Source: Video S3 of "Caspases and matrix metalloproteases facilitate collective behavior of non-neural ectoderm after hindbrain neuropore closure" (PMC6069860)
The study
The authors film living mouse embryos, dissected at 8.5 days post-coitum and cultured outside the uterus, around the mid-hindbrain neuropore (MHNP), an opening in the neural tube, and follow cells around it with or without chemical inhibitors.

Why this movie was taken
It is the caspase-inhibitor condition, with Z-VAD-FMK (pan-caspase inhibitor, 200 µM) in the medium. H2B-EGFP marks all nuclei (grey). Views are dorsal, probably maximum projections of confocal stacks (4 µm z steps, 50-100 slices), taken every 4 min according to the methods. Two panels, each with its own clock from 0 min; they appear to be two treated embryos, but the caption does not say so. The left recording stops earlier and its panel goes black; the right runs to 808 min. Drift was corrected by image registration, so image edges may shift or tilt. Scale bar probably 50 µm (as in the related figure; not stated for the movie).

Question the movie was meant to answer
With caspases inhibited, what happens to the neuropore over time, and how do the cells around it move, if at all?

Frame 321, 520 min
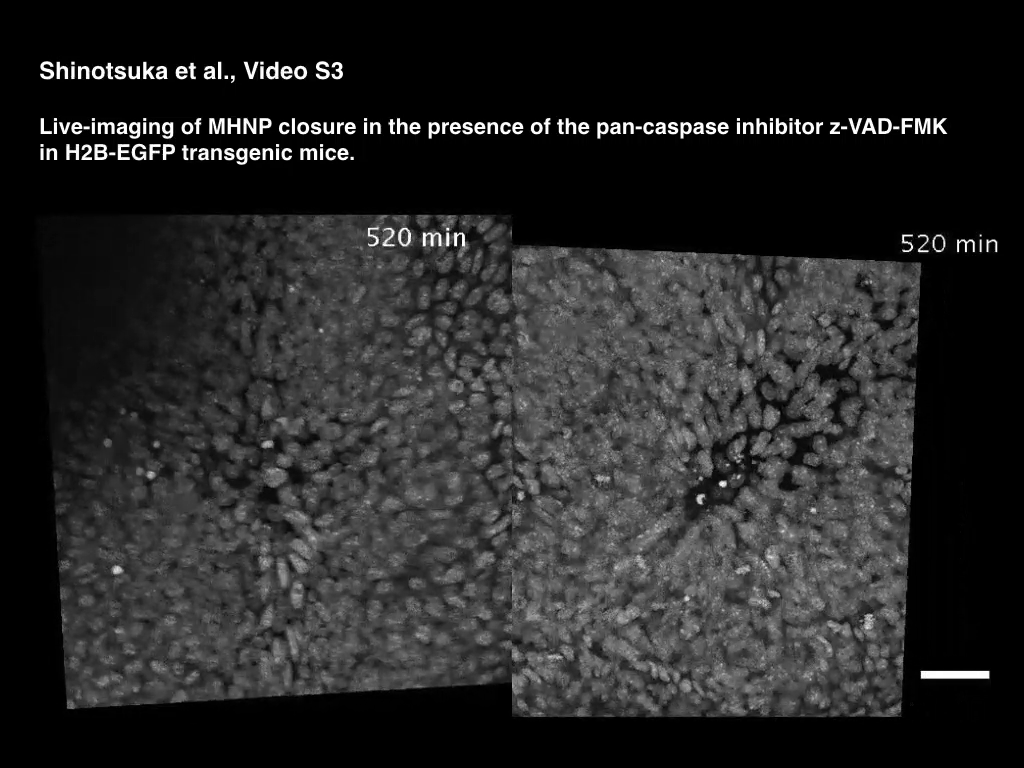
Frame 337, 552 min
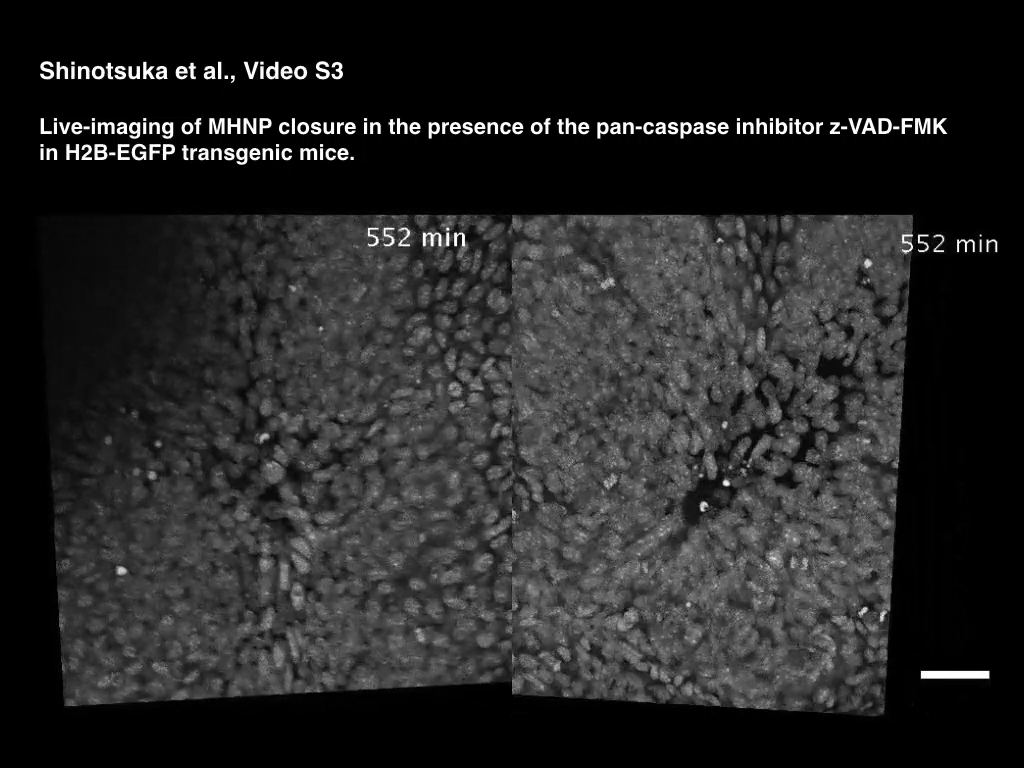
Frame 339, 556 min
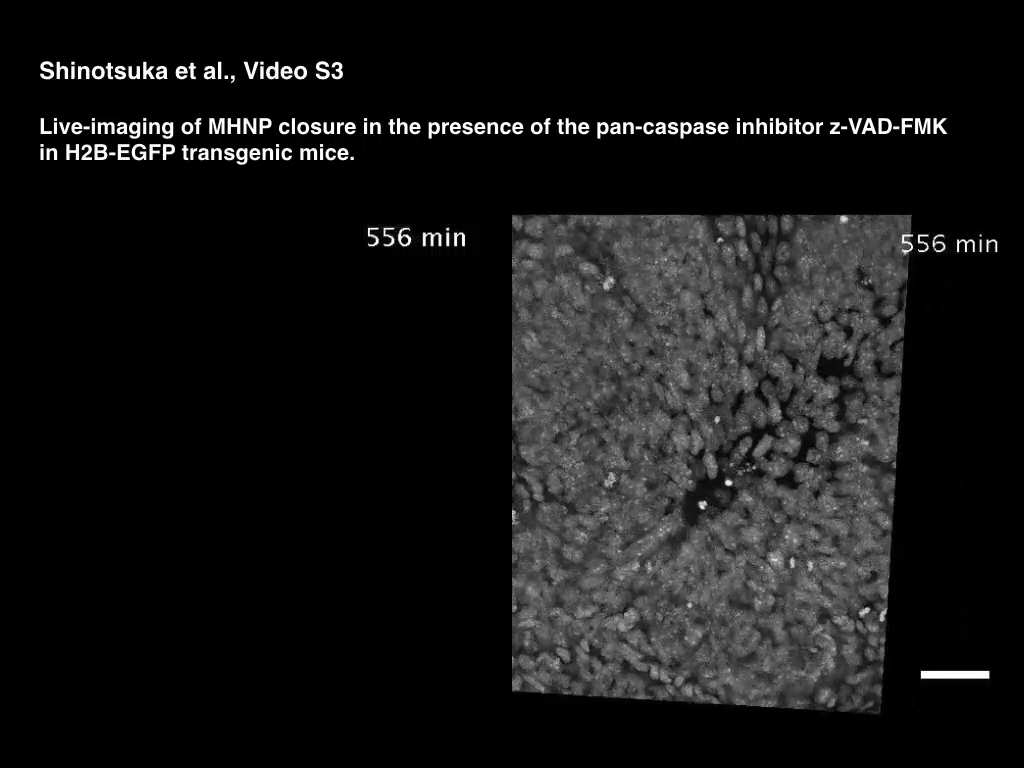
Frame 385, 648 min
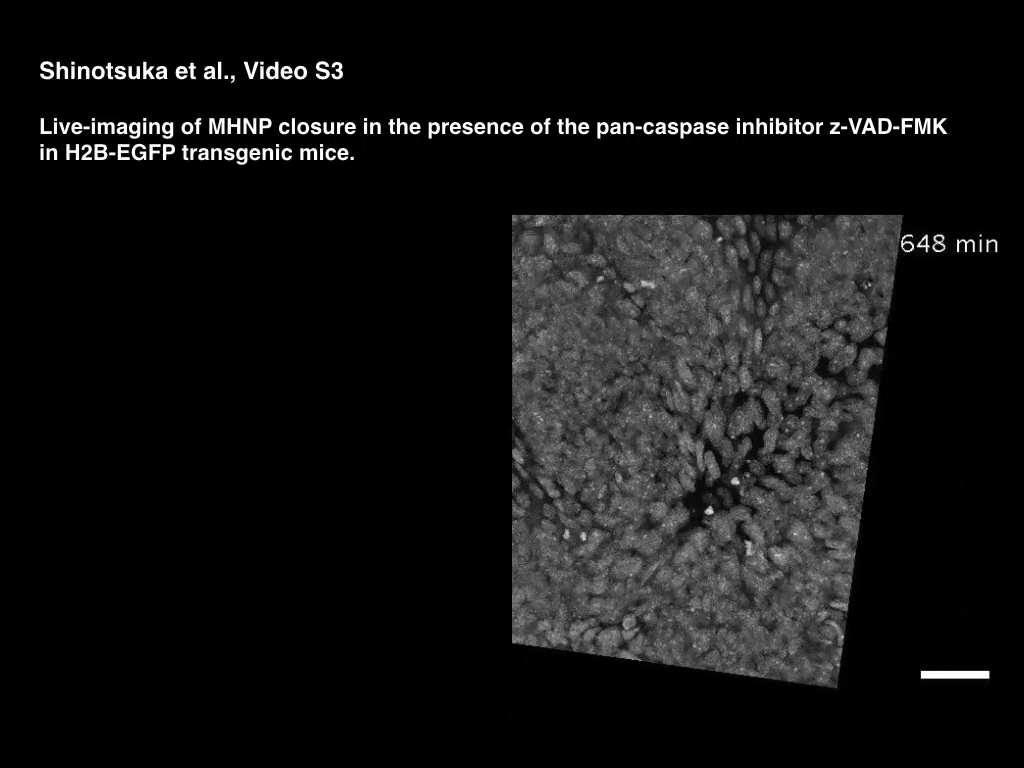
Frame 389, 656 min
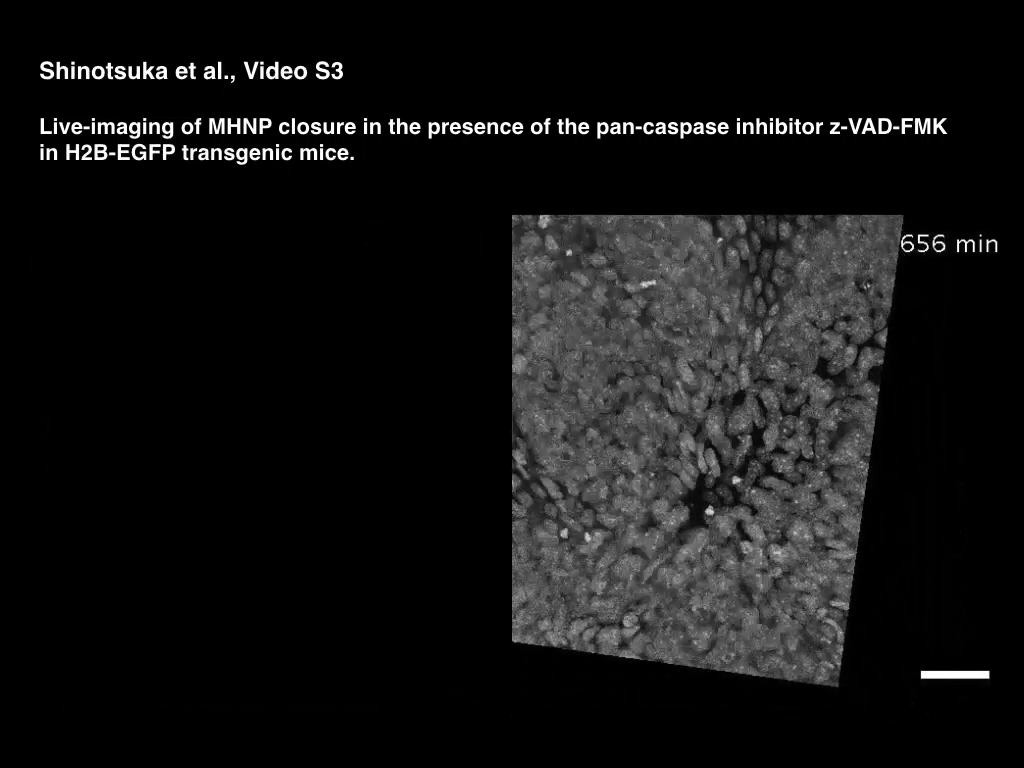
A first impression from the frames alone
A small bright cell-like body may travel nearly 200 µm across the seam, then slow. Seen: the notes track this body at almost 3 µm per min from 520 to 556 min. Candidate positions at 508, 564, 592 and 624 min lie roughly along the same path, giving perhaps 180 µm in about 2 h with the speed falling to around 1 µm per min after crossing. The joins between sampled frames are inferred. Established: neighbours in an epithelium do not usually move this fast, whereas amoeboid cells such as macrophages can. Inference: an early phagocyte carrying chromatin, or another motile cell with condensed chromatin, crosses the midline and passes the compact bodies without removing them. Debris carried over the surface is the main alternative.

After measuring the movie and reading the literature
Fast small bright body crosses the closed seam
In one caspase-inhibited mouse embryo, a tiny bright body can be followed for almost four hours as it travels about 330 µm across the freshly closed hindbrain at roughly 3 µm per minute in its fast phases, through tissue that barely moves; a second body in the same embryo made a similar run nearby, and what carries them is not known.

First, what could not be tested: depth, membrane and cell type. The one test of a phagocyte that could be run, a second nucleus travelling with the bright spot, was negative for both bodies. So the movement is established and its carrier is not.

After the hindbrain neuropore closes, surface cells shift slowly with their neighbours. In the right-hand embryo, one small bright body starts on the right flank at 504 min, crosses the seam around 540 min, and goes on through the opposite flank until about 732 min. It covers 332 µm net while the tissue moves at 0.05 µm/min. The first reader's 508-624 min stretch holds (186 µm; 2.7 µm/min at 520-556 min). The permanent slowing does not: the body pauses, runs at 2.9 µm/min, pauses again and moves on.

An automatic search found this body and one other, and nothing in 20 shuffles. The second runs 152 µm at 432-496 min but does not cross into the opposite flank, so the crossing rests on one body of two, in one embryo of seven panels. The other six panels gave none, although synthetic spots were recovered in 4/5 or 5/5 runs in each. They end by about 476-552 min, so nothing can be said about the inhibitor.

The spot is about 4 µm across, right for condensed chromatin. A dim zone several micrometres wide travels with it, in 51/51 and 17/17 frames, and recovers within about 16 min. Sixty shifted copies of each track show no such zone. This fits a cell whose cytoplasm displaces labelled nuclei, but shading by an object on top would look similar. Pauses with restarts, a rod shape at the seam and positions between nuclei favour crawling (by eye). I put an actively migrating cell at about 0.55, and a macrophage carrying a corpse at about 0.3. A corpse pushed by epithelial protrusions and surface debris stay at about 0.2 each. The body never comes closer than about 28 µm to the nearer bright seam body, so the claim that it ignores corpses is untested.

The source paper does not report this. Its four figures follow slow surface cells or fixed tissue, and its montage of this embryo skips the interval. Yolk-sac pre-macrophages reach the mouse brain around this stage, and fly macrophages chase corpses over long distances. What is left as new is one timed path. The original z-stacks, then a Csf1r or Cx3cr1 reporter, would settle it.

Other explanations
(1) Apoptotic corpse pushed by epithelial protrusions ('epithelial arms', zebrafish): about 0.2. For: corpse-like size, stop-and-go motion, no companion nucleus. Against: long directed runs while other bright spots barely move. Not testable without membranes.
(2) A motile cell whose own nucleus is compact or dying (neural crest, blood-lineage progenitor): about 0.25, counted within the 0.55. For: explains the missing second nucleus. Against: only about 4 µm across, stays bright for nearly 4 h (A).
(3) Debris or a loose cell moved over the surface by fluid: about 0.2. For: depth unknown, both bodies enter from a similar place, open culture medium, shading could give the dim zone. Against: pauses of 40-56 min with restarts (A), rod shape at the seam, positions between nuclei (B).
(4) False linking of different spots: below 0.02 for 504-648 min (continuous; 0 chains in 20 shuffles), higher across the bad scan at 652 min.
(5) Drift, registration or compression: below 0.02 (tissue 0.05 µm/min; shifted tracks give no dim zone).

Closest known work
Nearest opened: PMC5758709 (Stremmel 2018, keyword passages): yolk-sac CX3CR1+ pre-macrophages appear in blood from about E9 and enter the embryo mostly at E9.5-10.5, the brain being the primary early target. Same: plausible stage and region. Differs: the speeds it gives are intravascular (about 210 and 25 µm/s); no crawling across the hindbrain seam in those passages. Left as new: a 332 µm timed path across the just-closed mouse hindbrain, cell identity unknown.
PMC13522565 (opened, keyword passages): zebrafish epithelial arms push and disperse apoptotic targets that have no motility of their own. Same: travelling corpses in an early embryo. Differs: species and stage; no comparable speed or path in the passages.
PMC10952863 (opened, keyword passages): fly embryonic macrophages are highly motile and migrate to corpses over long distances. Same behaviour class, different animal.
PMC8126771 (mouse hindbrain neuropore closure; opening only): same site, about surface-ectoderm mechanics.
PMC13742673 (abstract only): myeloid entry to mouse retina at the optic fissure, coupled to a wave of cell death.
Yamaguchi 2011 (SCAT3 imaging of apoptotic cells in neural tube closure) is recalled from memory only; a title search did not return it.

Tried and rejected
False linking: rejected by montages and 0 chains in 20 shuffles. Drift: rejected by local registration. Permanent slowing after crossing: rejected; A restarts at 2.9 µm/min. Dim zone as a chance or selection effect of location: rejected by 60 shifted tracks each. Companion nucleus: looked for and not found; the only positive signal this measurement showed is the spot core itself, so a dim nucleus in a varying position would be averaged out. Greedy tracking before 504 min (A) and after 496 min (B) jumped to edge or static spots and was discarded. Front/rear asymmetry of the dim zone: too noisy. 'Passes the compact bodies without removing them': A's closest approach to the nearer seam body is 27.7 µm, so contact and removal were not tested. Absence from other embryos is not evidence of an inhibitor effect.

